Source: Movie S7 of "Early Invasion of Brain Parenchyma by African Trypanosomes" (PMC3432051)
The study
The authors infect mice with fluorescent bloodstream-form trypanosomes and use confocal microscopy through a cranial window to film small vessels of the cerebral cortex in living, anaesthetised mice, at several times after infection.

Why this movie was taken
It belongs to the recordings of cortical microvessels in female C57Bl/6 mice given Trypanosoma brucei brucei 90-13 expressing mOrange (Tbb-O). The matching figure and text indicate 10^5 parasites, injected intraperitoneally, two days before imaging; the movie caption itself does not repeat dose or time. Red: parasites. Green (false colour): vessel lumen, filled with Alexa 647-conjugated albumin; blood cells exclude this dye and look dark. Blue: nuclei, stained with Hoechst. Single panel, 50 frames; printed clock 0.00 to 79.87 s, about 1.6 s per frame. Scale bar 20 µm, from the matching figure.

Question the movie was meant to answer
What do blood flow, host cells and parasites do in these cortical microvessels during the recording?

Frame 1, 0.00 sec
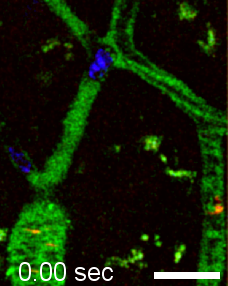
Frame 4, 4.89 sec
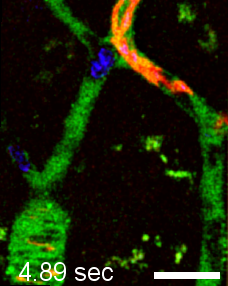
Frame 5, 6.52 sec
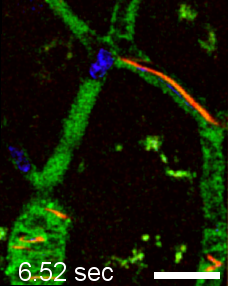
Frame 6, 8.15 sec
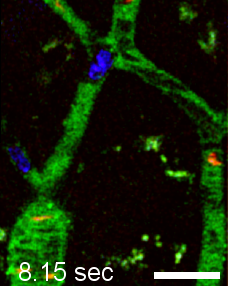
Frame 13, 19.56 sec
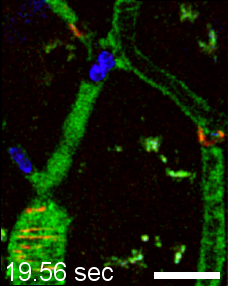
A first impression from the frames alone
A nucleated cell sits in the lumen for the whole recording while the capillary below it carries plasma but no visible cells. Seen: a Hoechst-stained nucleus (about 10 by 6 µm) holds its place in the dye path. The capillary below stays evenly dye-filled, with no blood-cell shadows or mOrange in the frames shown, while red cells and trypanosomes stream past a few µm away. Known: activated leukocytes are large and stiff enough to plug brain capillaries. Inference: an arrested leukocyte has probably closed this segment to cells, though not to plasma, about two days after infection. The parasites themselves do not adhere. The early vascular change here may therefore be host-cell arrest and not parasite arrest.

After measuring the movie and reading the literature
A lodged white blood cell blocks a capillary
Two days after trypanosome infection, one nucleated cell, probably a white blood cell, stays at a branch point of a mouse brain capillary for at least 80 seconds while no blood cells or parasites are seen in the vessel below it; the authors already show and describe this.

In this film of one mouse's cortical vessels, two days after infection, a stained nucleus sits where a capillary leaves a junction. It is there in 50 of 50 frames, measures about 10 by 6 µm and, after settling in the first ten frames, stays within about 1 µm. Tissue drift is below 0.1 µm.

The capillary below it is filled with dyed plasma. At seven sites cell shadows appear in 0 of 50 frames, and no parasite lies on its axis in 0 of 50 frames short of 50, that is, none is seen at all. The neighbouring limb shows shadows in 6 to 18 of 50 frames at each site, and saturated parasite signal. The measure sees traffic where there is traffic, so the observation is confirmed for this one vessel.

The interpretation is partly supported. There is no cell marker, no z-stack and no tracer, so leukocyte identity and full obstruction are inferred. The nucleus nearly fills the lumen, and a thin dye line passes it, although beside its centre that line is above threshold in only about a third of frames. Whether plasma flows past is untested: still dye and moving cell-free plasma look alike. Brightness there varies more than in static debris, so weak movement is not excluded. Infection as the cause is also untested; no uninfected movie exists, only a still. One vessel cannot show that host-cell arrest is the early vascular change.

No other movie of the five opened repeats the exact pattern. S3 shows cells stalled at a junction until flow resumes. In S9 one nucleus in a capillary stays put in 56 of 56 frames, but shadows remain in that vessel. S6, captioned as impaired flow, changes from frame to frame. I saw no clear plug in the frames viewed of S8 and S11.

The finding is not new. Figure 6, lower panel, is this movie, with an arrowhead on this nucleus and a legend saying that an arrested mononuclear leukocyte occludes a capillary and diverts flow into a collateral. Leukocyte plugging of brain capillaries is also known in other conditions.

One detail is absent from the passages I read. The upper-left limb also ends short of the junction, and one trypanosome lingers there for about 11 seconds. Later, parasites appear there in 0 of 35 frames, but occasional shadows persist, which speaks against complete closure. It remains a lead, seen once.

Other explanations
(1) Endothelial or pericyte nucleus at the branch, the vessel dipping out of the focal plane there: about 10%. For: no marker, one plane, right-hand dye line near the resolution limit; another immobile, narrow nucleus (9.8 x 3.4 µm) lies by a vessel at lower left. Against: rounder, central in the dye gap, dye on both sides, no cells below. (2) Capillary free of red cells through ordinary plasma skimming, nucleus incidental: about 5%. (3) Stall caused by surgery, anaesthesia or laser: concerns cause, cannot be tested here. Stalls also occur in wild-type mice (PMC7303150); the paper cites exclusion criteria and a control still without arrested cells. (4) Drift, duplicated frames, display artefact: rejected.

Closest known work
Nearest: PMC3432051 (the source, opened): same cell, same movie, same conclusion; nothing in the main finding is left as new. PMC8395146 (opened): leukocytes plugging cortical capillaries after subarachnoid haemorrhage, infrequent; different cause. PMC7303150 (opened): non-flowing cortical capillaries, many with leukocytes, in APP/PS1 and wild-type mice; no infection. PMC8962364 (opened): capillary stalling and leukocyte adhesion molecules after pericyte loss. PMC4256476 (opened): cerebral malaria, leukocyte arrest restricts venous flow, complete occlusion not observed. PMC4400075 (abstract only): later lymphocyte response in the meninges in T. brucei infection.

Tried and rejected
Drift, duplicated frames and display artefact. Wrong scale-bar row in a check, corrected in a check. Search for passing cells or parasites in the blocked capillary: none. Plasma flow from intensity fluctuations: lag-1 correlations -0.37 to 0.28, uninformative. Complete stasis in the upper-left limb: not supported, since shadows persist. Literature searches gave no trypanosome report of capillary plugging besides the source, but cover only openly licensed titles and abstracts.

